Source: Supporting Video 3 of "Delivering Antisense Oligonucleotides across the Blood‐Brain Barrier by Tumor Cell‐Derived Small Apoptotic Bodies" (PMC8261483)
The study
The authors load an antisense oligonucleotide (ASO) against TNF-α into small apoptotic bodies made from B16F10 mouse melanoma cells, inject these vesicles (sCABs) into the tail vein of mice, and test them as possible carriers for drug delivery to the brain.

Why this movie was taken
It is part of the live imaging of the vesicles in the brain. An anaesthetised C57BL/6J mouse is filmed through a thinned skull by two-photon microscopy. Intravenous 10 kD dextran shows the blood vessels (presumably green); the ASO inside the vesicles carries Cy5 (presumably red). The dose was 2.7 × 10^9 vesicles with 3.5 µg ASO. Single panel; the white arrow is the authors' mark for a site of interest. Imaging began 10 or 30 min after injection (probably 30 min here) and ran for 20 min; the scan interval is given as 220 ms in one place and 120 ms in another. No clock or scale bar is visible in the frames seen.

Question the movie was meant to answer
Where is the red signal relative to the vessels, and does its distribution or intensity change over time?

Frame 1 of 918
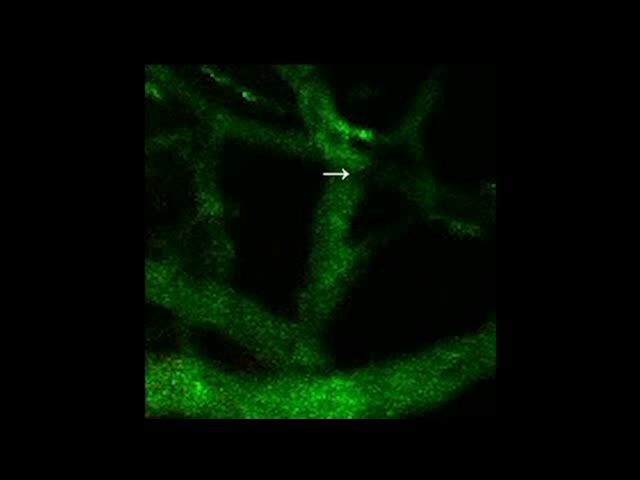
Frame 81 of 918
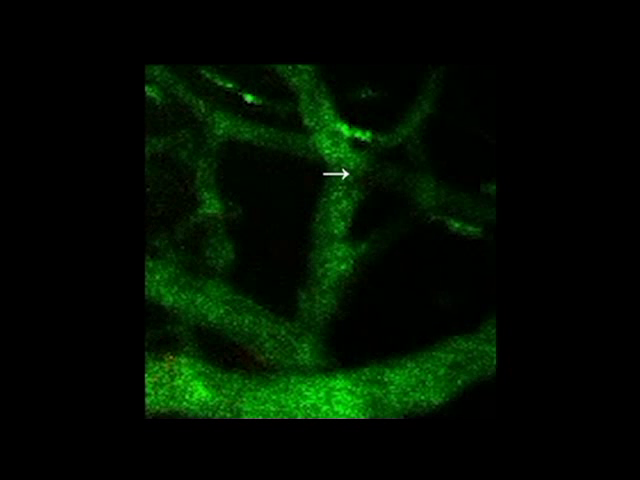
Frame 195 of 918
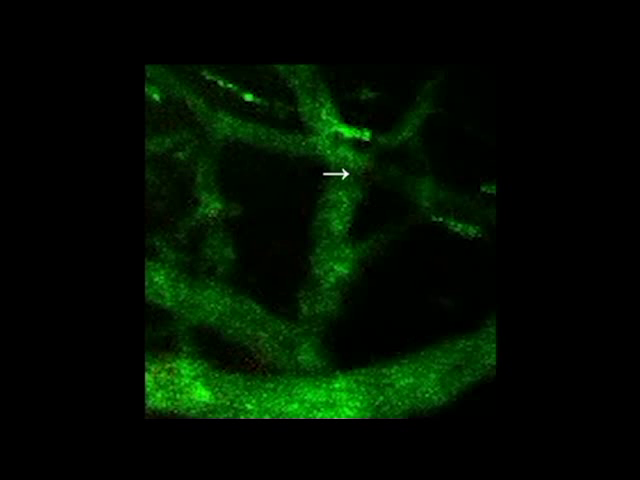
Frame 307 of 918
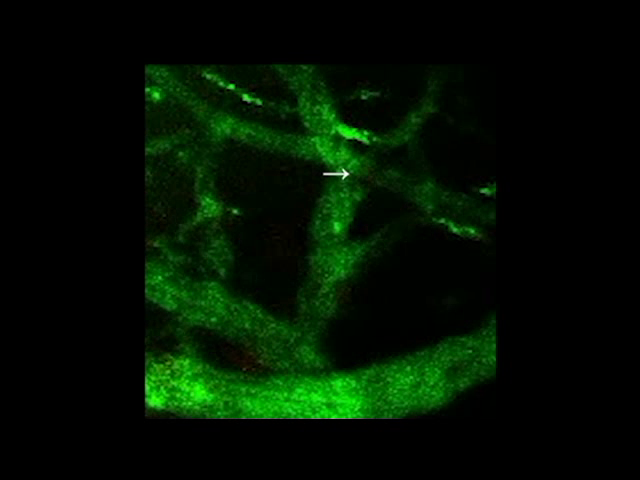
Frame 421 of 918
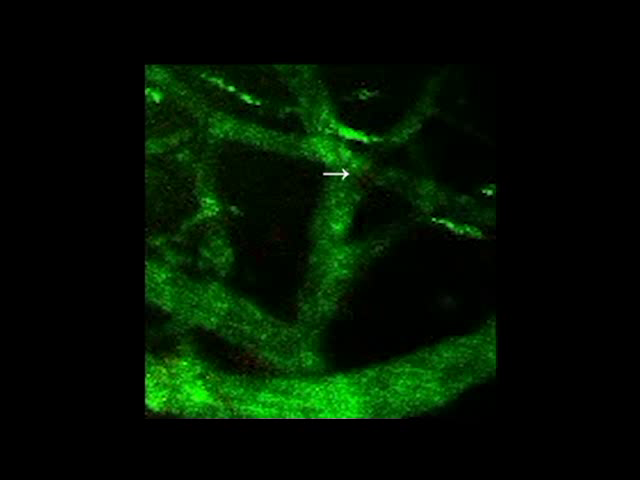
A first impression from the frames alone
A macrophage-like cell on the vessel wall appears to load dextran but gains no clear Cy5. Frames: a fuzzy bright segment of the vessel becomes a sharp star-shaped body with defined processes by about frames 626-649. It stays bright to the end while the vessel segment above it blurs. No Cy5 patch comparable to the arrowed notch forms in the body; only faint specks appear beside its short process around frames 808-834. Established knowledge: perivascular and pial macrophages take up blood-borne dextran and debris, and phagocytes normally clear apoptotic bodies. Inference: if this is a macrophage, it is taking up tracer without obviously collecting apoptotic-body cargo, which would be unexpected for this carrier. Focus on a capillary junction is the main alternative, since the sharpening comes with general focus drift.

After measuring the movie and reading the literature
One star-shaped body brightens, like its surroundings
One star-shaped body on a small brain-surface vessel doubles in green dye brightness without gaining red drug signal in its core, but about half of the other bright spots brighten as much, and a red patch beside it may be there by chance.

Brain-surface vessels carry scavenger macrophages on their outer wall, so a dextran-bright branched body is a fair place to ask what becomes of injected apoptotic bodies. The first reader said that one such body loads dextran but not Cy5. The tests that would settle this, a cell marker, a z-stack and a free-Cy5 or unlabelled control, do not exist for this movie, and one test that could be run went against it. Everything below rests on one body in one movie.

The green rise is real. Net of background, the body doubles (71 to 141) while the vessel segment above stays flat (31 to 29). But it is not special: 36 of 40 compact green peaks brighten, and 19 of the other 39 gain more local contrast than the body. Field mean rises 34 to 55, left tissue about fivefold. The branched form is already faintly present in the first 60 frames, so no star forms. Focus is a strong rival, because vessels at the top and right fade as the left brightens. Against simple refocusing, the lower-left process keeps its width (11.0 to 10.5 px) as its amplitude more than doubles, and the body's edge broadens. What looks like heavy dextran leakage in Video 1 makes leaked tracer plausible. A dextran-laden scavenger cell is my leading reading at about 45%, not a demonstration.

The red half is right for the core only. Raw red specks on bright green are mostly compression, because blue rises with them; red minus blue stays near zero in green-only Video 1. By that measure the core gains no local excess (-0.3, CI -1.0 to 0.5), while the arrowed notch reaches 20.1, so the test can find accumulation. A patch touching the lower-right margin also grows, 1.1 to 3.3 to 7.7, sustained from about frame 207. It is seventh of 13 red patches in the field, and red patches lie near green peaks no more than chance (31% against 26%). Its position therefore supports neither uptake nor sparing. Calling this a macrophage that ignores the cargo is untested.

The paper describes only abluminal accumulation and microglial uptake. Fig 2i appears cropped to exclude the body, and Figs 3, S15 and S16 carry no perivascular macrophage marker. Rapid uptake of 10 kD dextran by border macrophages is known ex vivo, and perivascular scavenging is long established. What remains is one unidentified body, ordinary for its field. CD206 labelling with z-stacks and a free-Cy5-ASO control would decide it.

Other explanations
1) Focus tilt/drift or rising detection bringing up a static bright cell or junction, about 35%. For: field-wide brightening, 36 of 40 peaks rise, top/right vessels fade, late 2 px local shift. Against: process width constant, body edge broadens rather than sharpens, vessel above flat. 
2) Capillary branch or stagnant plasma, about 15%. For: lies on a vessel line; fluctuation index 0.79 equals that of the adjoining vessel 0.77, below large vessels 0.94-1.06, so it does not discriminate. Against: brighter than the vessel it joins, short blunt process. 
3) Other perivascular cell (pericyte, fibroblast, autofluorescent granular cell), about 5%; no marker to tell. 
Red patch: about 70% real red-channel signal rather than codec artefact (a check control). Autofluorescence, green leakage or focus remain open, since red rises at 13 sites. Chance position next to the body is a live rival: 8% per site.

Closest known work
Nearest: PMC12713129 (opened, passages): border-associated macrophages rapidly engulf 10,000 MW dextran in 30-min assays, far more than microglia. Same: tracer size, time scale. Differs: dissociated cells, not blood-borne tracer live. 
PMC5423774 (opened, passages): describes mammalian Mato/FGP perivascular cells as scavengers of injected particles; zebrafish equivalents take up intracranial India ink. Differs: species, route. 
PMC9671215 (opened, passages): ASO lipid nanoparticles enter CD206+ perivascular/meningeal macrophages after intracerebroventricular dosing; says IV/IP clodronate liposomes deplete them poorly. Differs: route, carrier, fixed tissue. 
PMC6083589 (opened, passages): border macrophages raise pial permeability after stroke; background. 
PMC8257611 (abstract; word search for macrophage/phago empty): IV nanoparticle transcytosis at venules. 
Left as new: only one unidentified body seen live with no local red gain in its core.

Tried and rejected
Raw red as Cy5: rejected (equal blue). R-0.13G subtraction: replaced by R-B. Flow fluctuation: inconclusive. Specific green gain: not supported, 19 of 39 other peaks gain more. Red patches gathering at green bodies: not supported, 31% against 26% by chance. My earlier suggestion that the marginal patch hints at a scavenger sink is withdrawn. ROIs 'brightTop' and 'spotTop' missed their object and are not used.

